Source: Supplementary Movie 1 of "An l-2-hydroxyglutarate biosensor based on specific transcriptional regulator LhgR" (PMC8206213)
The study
The authors build FRET sensors for the metabolite L-2-hydroxyglutarate (L-2-HG) by placing the bacterial regulator LhgR between two fluorescent proteins, mTFP (donor) and Venus (acceptor), and test them in vitro, in body fluids, in bacteria and in human cells.

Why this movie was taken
It is part of testing the sensors in living cells. Single HEK293FT cells express, in the cytosol, one of three sensor variants (LHGFR0N3C, LHGFR0N7C or LHGFR3N7C), which differ in how LhgR was truncated. 10 mM L-2-HG is added at time zero. The images appear to be pseudocoloured maps of the Venus/mTFP emission ratio, the FRET readout, from confocal imaging (458 nm excitation) every 30 s. The clock (min:s, bottom right) gives time relative to addition; a "+L-2-HG" label also appears. The first and last frames show different cells, so the variants are probably shown one after another with the clock restarting; their order is not confirmed. No colour or scale bar is visible in the frames checked.

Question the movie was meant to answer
Does the emission ratio in single cells change after L-2-HG is added, when and where, and does this differ between variants?

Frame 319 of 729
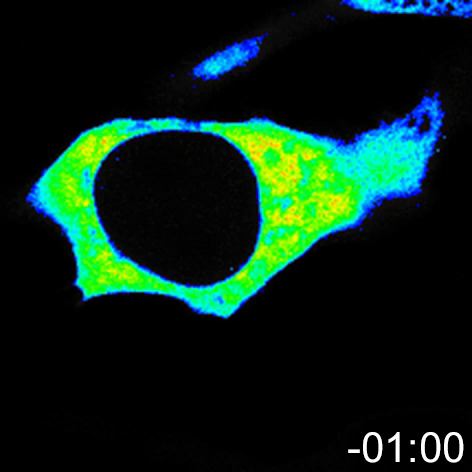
This HEK293FT cell is at its pre-stimulus baseline: at −01:00 its cytosol contains LHGFR0N7C, named in the title before it, but no L-2-HG has been added. The LHGFR0N3C cell shown earlier gives the comparison. It was steady until about 00:30 after addition, rose through all its cytosol until 02:00–02:30, then largely levelled off, as expected if L-2-HG enters within two minutes and binds LhgR. A neighbour touching it rose at the same time but fell back to its starting level by about 06:00.

Here the sensor fills the cell body and its tapering process and is absent from the large oval nucleus, probably because the mTFP–LhgR–Venus fusion is too large to pass nuclear pores easily. Small low-signal patches beside the nucleus may be organelles that exclude it.

Human cells make L-2-HG when lactate and malate dehydrogenases act on 2-oxoglutarate, and mitochondrial L2HGDH oxidises it back. A later sensor put the resting level in HEK293FT cells near 52 µM and judged LHGFR0N3C and LHGFR0N7C too tight-binding for such levels (PMC11425224), so this sensor could be partly occupied already, leaving less room to respond.

Signal is highest in the thick perinuclear cytosol and lower in the process and along the edges. A small, diffusible metabolite should not hold such a gradient, so it more likely reflects cell thickness and sensor brightness. The meaningful comparison is each region against its own baseline.

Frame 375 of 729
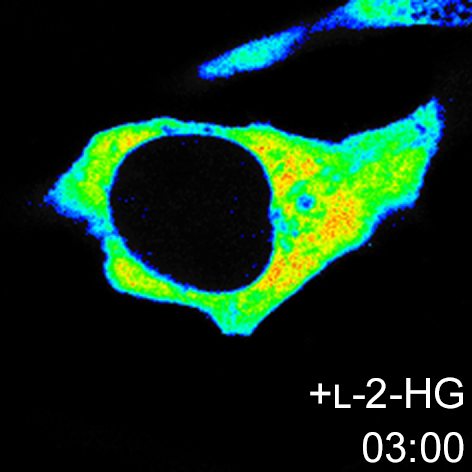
The LHGFR0N7C cell gives a gradual, uneven rise, with no step at the addition of L-2-HG. Averaged over the cytosol, the signal climbs no faster after 00:00 than in the minute before it, so most of this drift cannot be credited to the ligand. The broad process is the exception: it is almost flat before addition, begins to rise around 00:00, has clearly risen by 01:00 and keeps climbing to 02:30. The perinuclear cytosol gains a little by 01:30–02:00, then changes little to 03:00, and the cytosol behind the nucleus shows no lasting gain.

The process alone has the timing expected if L-2-HG crosses the plasma membrane within a minute or two and binds LhgR. But a diffusible ligand should raise the rear cytosol too. Meanwhile the cell is moving: its pointed rear corner rounds off by 01:00, its rear tip retracts, the nucleus starts to shift toward the process and the process fills out. Thicker cytosol entering the optical section there could produce the same gain. A round, sensor-excluding compartment, perhaps a vacuole, appears beside the nucleus by 01:00.

The neighbouring cell brightens as its tip extends, peaks at 01:00–01:30 and has lost about half of that gain by 02:30, so it does not show the sustained response that shared exposure to L-2-HG would predict.

The nucleus remains without sensor, so this readout is cytosolic only.

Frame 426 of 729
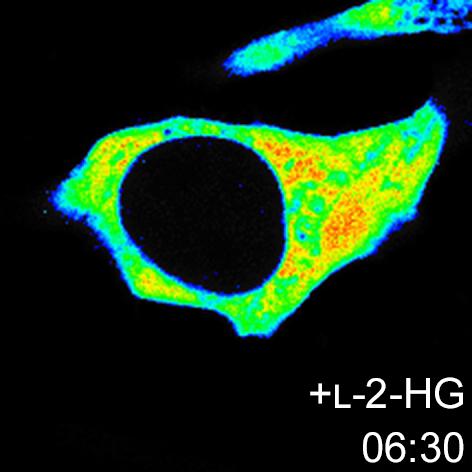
The LHGFR0N7C cell's cytosolic signal climbs again after its pause at 02:30–03:00. The broad process makes most of its gain between 03:00 and 04:00, then rises only slowly to 06:30, and the perinuclear cytosol gains a little over the same early minute. If this is rising Venus/mTFP ratio, the slow climb suggests that L-2-HG is still accumulating inside: ligand binding to LhgR is probably much faster than minutes, so membrane transport would set the pace.

Cell movement fits at least as well. The nucleus keeps shifting toward the process and the rear margin follows, while the process fills out and its concave margin straightens as the signal there rises. The neighbouring cell thickens at its narrow neck and brightens again between 03:00 and 04:00, then stays level while it withdraws its tip. Two cells gaining together could reflect shared L-2-HG exposure, but both gain where cytosol is also filling in, so thicker cytosol in the optical section or a shared focus change could contribute.

The round sensor-excluding compartment beside the nucleus becomes smaller or leaves the focal plane, while other excluded patches persist, as expected for moving organelles rather than local differences in L-2-HG.

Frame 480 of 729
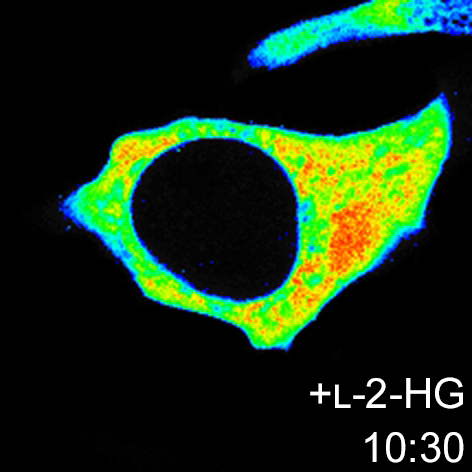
The LHGFR0N7C cell gains signal in two places, one after the other. The broad process keeps climbing from 06:30 to about 08:30 and then levels off, while the perinuclear cytosol holds still until 08:00. From 08:30 the gain moves to a compact perinuclear patch, most clearly by 10:30, and to the small lower protrusion, which rises late, after 09:00. If warmer colour means a higher Venus/mTFP ratio, slow L-2-HG uptake could continue beyond ten minutes, with no clear plateau for the cell as a whole.

The sequence argues against that as the main cause. L-2-HG should diffuse across the cytosol in seconds, so regions should rise together, and a lasting hot patch is unlikely to be a local pool of metabolite. The nucleus is still shifting toward the process, the rear margin follows, and the cell's sectioned area keeps growing. The sensor-excluding bodies beside the nucleus rearrange and become less prominent. Thicker or less organelle-crowded cytosol may therefore raise each region in turn. Low values at edges and organelles also suggest that the map partly follows sensor brightness rather than ratio alone.

The neighbouring cell keeps withdrawing its tip but shows no matching strong rise, which weakens the case for a shared, dose-driven response during this interval.

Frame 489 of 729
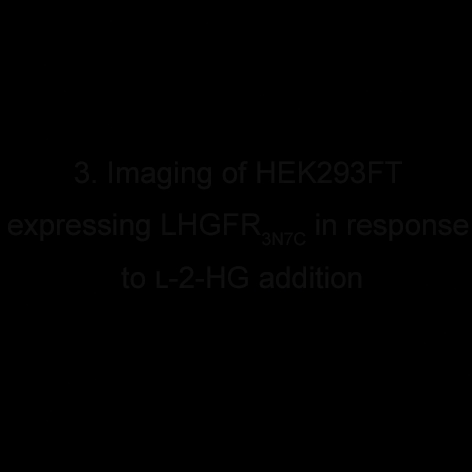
No cell is visible now: the LHGFR0N7C recording has ended, and a title introduces HEK293FT cells expressing LHGFR3N7C as the third test. The last view of the LHGFR0N7C cell, at 10:30, leaves its slow drift without a demonstrated plateau, unlike the LHGFR0N3C cell before it, which largely levelled off by about 02:30. Both cells received the same dose, so the difference could lie in the sensor, in uptake or in how much each cell moved.

The name LHGFR3N7C suggests that LhgR has lost three residues at its N terminus and seven at its C terminus. Shorter ends probably hold mTFP and Venus more rigidly against LhgR, so the same ligand-induced movement could change FRET by a different amount, or even in a different direction. L-2-HG entry depends on the host cell rather than the sensor, so similar timing with a different amplitude would suggest a sensor effect, although cells vary in uptake and affinity can alter apparent timing.

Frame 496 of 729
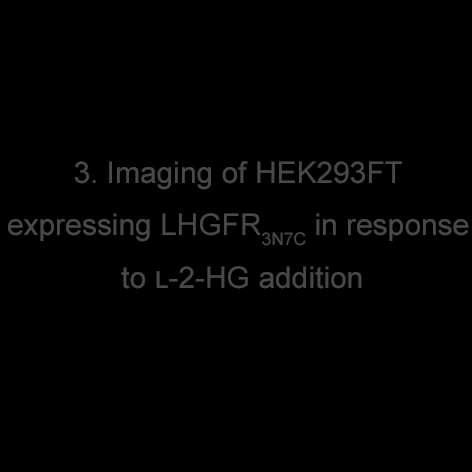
No HEK293FT cell is in view during this interval: only the title for the LHGFR3N7C recording fades in, so there is no new evidence on L-2-HG entry or binding.

When the third cell appears, its cytosolic ratio before addition will matter most, because the second cell was already drifting before it received L-2-HG. If LHGFR3N7C responds and then levels off, the plateau could mean that cytosolic L-2-HG has reached a steady level or that the sensor is saturated. The ratio alone cannot separate these, since a tighter-binding sensor would probably saturate while L-2-HG was still entering.

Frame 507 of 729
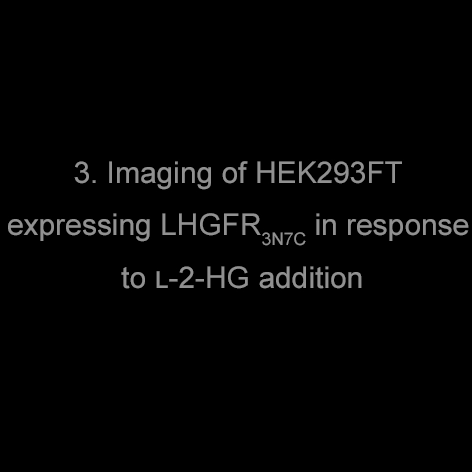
No HEK293FT cell is in view yet. Only the LHGFR3N7C title is still brightening, so this interval says nothing new about L-2-HG entry or sensor binding.

One further control matters for reading the third cell. In other work, Venus loses fluorescence as pH falls, while mTFP is more acid-resistant. If 10 mM L-2-HG, or its uptake together with protons, acidified the cytosol, the Venus/mTFP ratio would tend to fall even without LhgR changing shape. A drop in this cell would therefore need a pH control or a non-binding sensor to be credited to L-2-HG, whereas acidification alone would not readily explain a rise.

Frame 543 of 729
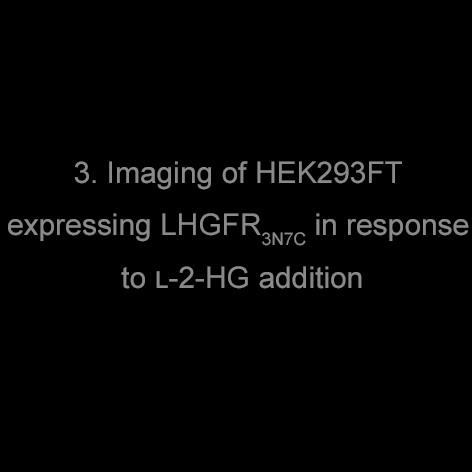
No HEK293FT cell is visible yet: the LHGFR3N7C title reaches full brightness and begins to fade, so the third cell's resting ratio and its response to L-2-HG remain unknown.

Cell volume is another thing to check once that cell appears. If the 10 mM L-2-HG was added as a disodium salt without osmotic compensation, it would raise external osmolarity by up to about 30 mOsm, and water would leave the cell within a minute or so. Mild shrinkage would concentrate the sensor and could alter cell shape, but it should barely change a properly calculated Venus/mTFP ratio. A ratio change throughout the cytosol while the outline stays steady would therefore be stronger evidence of L-2-HG binding to LhgR than the second cell gave, because that cell changed shape as its signal rose.

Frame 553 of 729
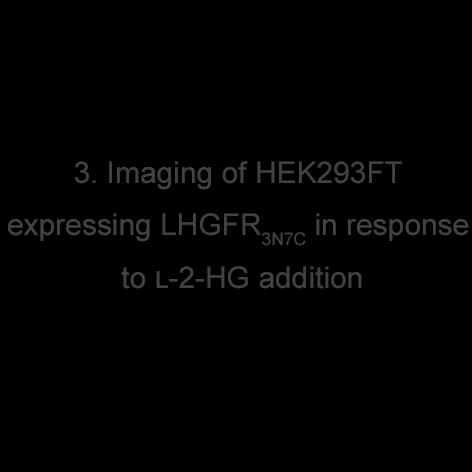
No HEK293FT cell is visible in this interval: the LHGFR3N7C title is only fading out. The third cell's resting ratio, and any response to L-2-HG, are still unseen, so the comparison between variants cannot be made yet.

When the cell appears, its resting ratio will not by itself give the basal L-2-HG level. That ratio also depends on how the shortened LhgR ends hold mTFP and Venus apart, so a different starting colour from the second cell could simply reflect sensor geometry. The change from this cell's own baseline is the useful measure, and even that would come from one cell with its own uptake rate.

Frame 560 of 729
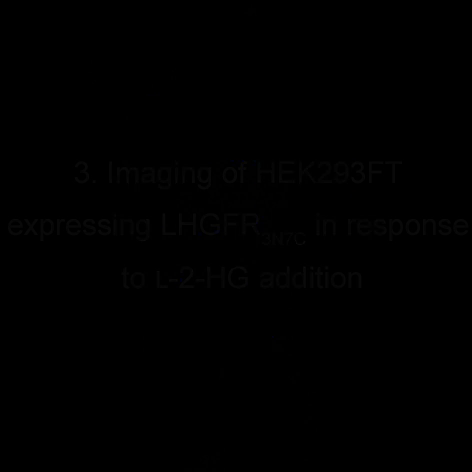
The third HEK293FT cell still cannot be read. The LHGFR3N7C title has almost gone, and the very faint specks that appear with it are too sparse and shapeless to be a cell fading in; they are more likely a compression effect. They give no outline, resting ratio or response to L-2-HG.

One more property of the sensor could affect that resting ratio. LhgR belongs to the GntR family, whose members typically act as dimers in bacteria. If the fusion proteins also pair up in the cytosol, mTFP on one molecule could transfer energy to Venus on its partner, so FRET might depend partly on how much sensor a cell makes, as well as on how its ends were shortened. Expression should change little over ten minutes, so a prompt shift after addition would still point to ligand binding rather than to pairing set by sensor concentration.

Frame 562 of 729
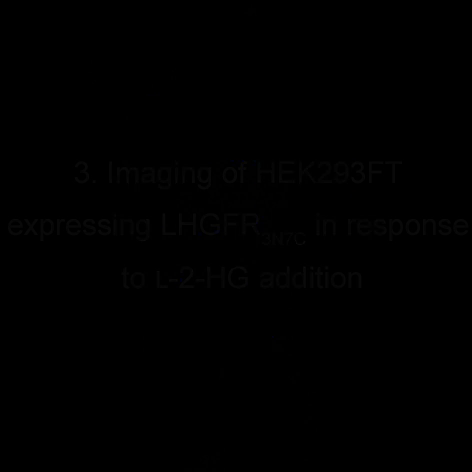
The third HEK293FT cell, expressing LHGFR3N7C, still gives no readable signal. The title is nearly gone, and the faint specks with it show no cytosol, nucleus or ratio. Nothing new can be said about L-2-HG entry or binding.

One point bears on what to expect next. The free L-2-HG dianion probably crosses the plasma membrane poorly, and in later work HEK293FT cells were either given a membrane-permeable octyl ester or had their plasma membrane opened with digitonin before free L-2-HG was added (PMC11425224). Whether the membrane was left intact here is not stated. If it was, and the 10 mM L-2-HG is the free form, the cytosolic concentration could stay well below 10 mM for minutes, and the third cell's response would report slow uptake as much as the sensor's own affinity. If it was opened, the ligand should reach the whole cytosol almost at once.

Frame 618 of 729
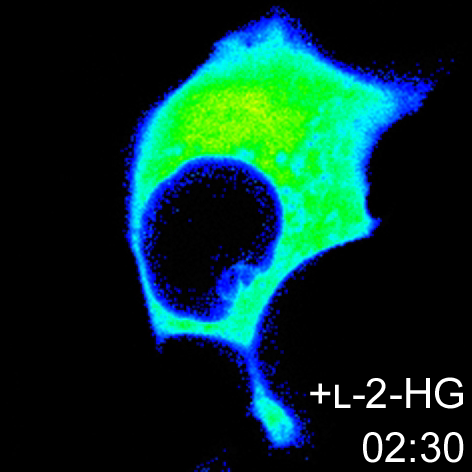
The LHGFR3N7C cell shows no clear response to L-2-HG in the first two and a half minutes: its main changes were already under way before addition. Its sensor fills the cytosol and is absent from the nucleus apart from a lobe at the lower nuclear edge, probably cytosol folding into or over it. The thick perinuclear cytosol stays near its −00:30 level, with its high-signal zone broadening only slightly by 02:30.

The main gain is in the thin cytosol along the concave flank. Its edge advances and its signal starts to rise between −01:00 and 00:00, the low-signal border then shrinks fastest from 00:30 to 01:30, and the gain is still creeping on at 02:30. The margin on the opposite side of the cell brightens in the same way, also starting before addition. A gain that begins before the ligand and spares the thick centre fits spreading or thickening of the thin margins, or a small focus shift, better than L-2-HG uptake, although weak uptake on top of it remains possible.

Meanwhile, the process thins at its stalk, where signal falls from the first frames, and its end rounds into a bead. Small sensor-excluding bodies near the nucleus shift between time points, probably vesicles or other organelles. A sensor effect cannot be separated from slow entry.

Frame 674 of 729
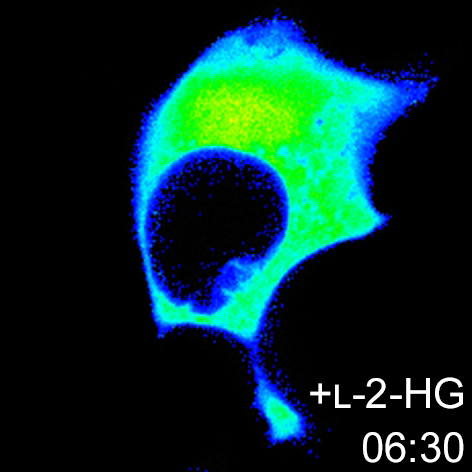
The LHGFR3N7C cell still shows no coherent cytosolic rise by 06:30. The thick perinuclear cytosol holds roughly its 02:30 level, while the thin margins peak at about 03:00–03:30 and then lose signal: the concave flank develops a broader low-signal border from 04:00, the opposite margin fades from 04:00 to 06:30, and the upper margin dims too. This loss of the flank gain weakens uptake as its explanation. If L-2-HG binding lowers Venus/mTFP in this variant, the fall could be a response, but a diffusible ligand should lower the centre too.

A change in cell height or focus explains the pattern better, because the thin margins on both sides dim together while the thick centre hardly moves. The concave flank does not draw inward and the adjacent corner sharpens outward, so its edge has probably thinned. The lower margin meanwhile pulls up, with the nucleus moving slightly the same way, probably through actomyosin tension. The sensor-containing fold at the lower nuclear edge persists, and by 05:30 a smaller notch appears beside it, suggesting cytosol indenting or overlapping the nucleus. The stalk goes on fading, yet its bead keeps its brightness.

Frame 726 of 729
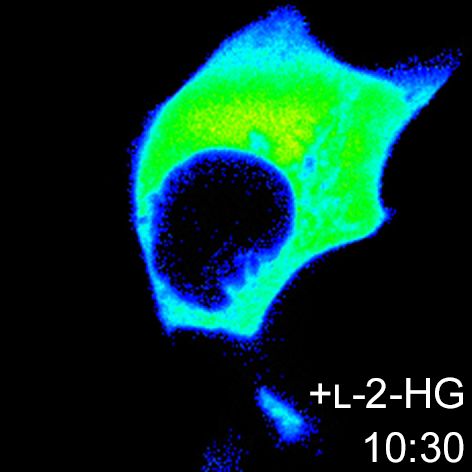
The LHGFR3N7C cell ends at 10:30 without a clear shared cytosolic response, although its concave flank recovers: the low-signal border narrows from 07:00–07:30, the flank edge moves outward, and the cytosol behind it gains until about 09:30–10:00. The earlier loss was therefore temporary. The opposite margin recovers over the same minutes while the low-signal zone along the upper margin widens, so cytosol is probably shifting from the top of the cell into its two sides, or the focal plane has tilted or moved. The perinuclear maximum broadens toward the flank but gains no level.

The bead below the cell argues against uptake as the main cause. Its high surface-to-volume ratio should let L-2-HG accumulate quickly, yet after 07:00 it dims and narrows. Its stalk falls below continuous detection by 07:30, through thinning, breakage or leaving focus.

Sensor-excluding threads become aligned between nucleus and flank, probably mitochondria or other organelles along stretched cytoskeleton, and the lower nuclear fold becomes finger-like.

LHGFR3N7C thus shows a less coherent rise than either earlier cell, and nothing like the rapid one in the LHGFR0N3C cell, but single, shape-changing cells cannot separate sensor performance from uptake.

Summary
Three HEK293FT cells carry a cytosolic sensor in which L-2-HG binding to LhgR should shift mTFP relative to Venus and change the emission ratio. Titles give the order: LHGFR0N3C, LHGFR0N7C, LHGFR3N7C. The LHGFR0N3C cell was steady before addition, then rose across its cytosol from about 00:30, half-way by roughly 01:10, and largely levelled off from 02:00–02:30. In the LHGFR0N7C cell, the cytosolic average was already drifting up before addition and climbed no faster afterwards. Its broad process rose from about 00:00 until 08:30, then a perinuclear patch and the lower protrusion rose until 10:30, while the process filled out and the nucleus and rear margin shifted toward it. The cytosol behind the nucleus showed no net gain.

The LHGFR3N7C cell showed no coherent rise. Its thin margins gained signal from before addition until about 03:00, lost it by 06:30 and recovered by 09:30–10:00, while the thick centre hardly changed and its stalk faded from view by 07:30. All three nuclei largely excluded sensor. Signal fell toward edges and thin regions in every cell, so the map partly follows cell thickness or sensor amount.

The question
The movie answers partly. LHGFR0N3C gives the clearest response: a quiet baseline, a rise in all cytosolic regions within two minutes and a near-plateau (compare 00:00, 02:00 and 10:30 of the first recording). This fits L-2-HG entering and binding. LHGFR0N7C ends higher (frames 319 and 480), but its earlier drift, shape change and region-by-region timing prevent confident attribution. For LHGFR3N7C a response is not established (frames 618, 674 and 726). Later work cites LHGFR0N3C and LHGFR0N7C as the sensors developed, with responses below 61% and high affinity, and puts resting L-2-HG in these cells near 52 µM (PMC11425224), so partial occupation at rest could limit any change. One cell each cannot separate sensor design from uptake, expression or movement. Colour scale, vehicle control and replicates are missing, and whether the plasma membrane was permeabilised is not stated.

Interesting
A neighbour touching the LHGFR0N3C cell rises with it over 00:30–02:30, then falls back to its starting level by about 06:00 and below it by 10:30, while the main cell stays high. I am confident of the rise and fall. The rise fits shared exposure; the fall could be focus, movement out of view or loss of sensor, which z-stacks and separate mTFP and Venus channels would distinguish.

The LHGFR0N7C cell's nucleus moves toward the broad process by about a quarter of its width while the outer end stays nearly in place. I am confident about the shape change. It could be ordinary motility or a response to osmolarity, which vehicle and osmolarity-matched controls would distinguish. A non-binding sensor would test whether its late perinuclear hot patch is thick, organelle-poor cytosol, since diffusion should erase a local L-2-HG pool.

In the LHGFR3N7C cell, sensor-bearing cytosol projects into the lower nuclear outline and becomes finger-like as the cell changes shape. The shape is clear, but an invagination of the nuclear envelope cannot be told from overlying cytosol. A lamin marker with z-stacks would decide, and inhibiting myosin II would test whether tension drives it.

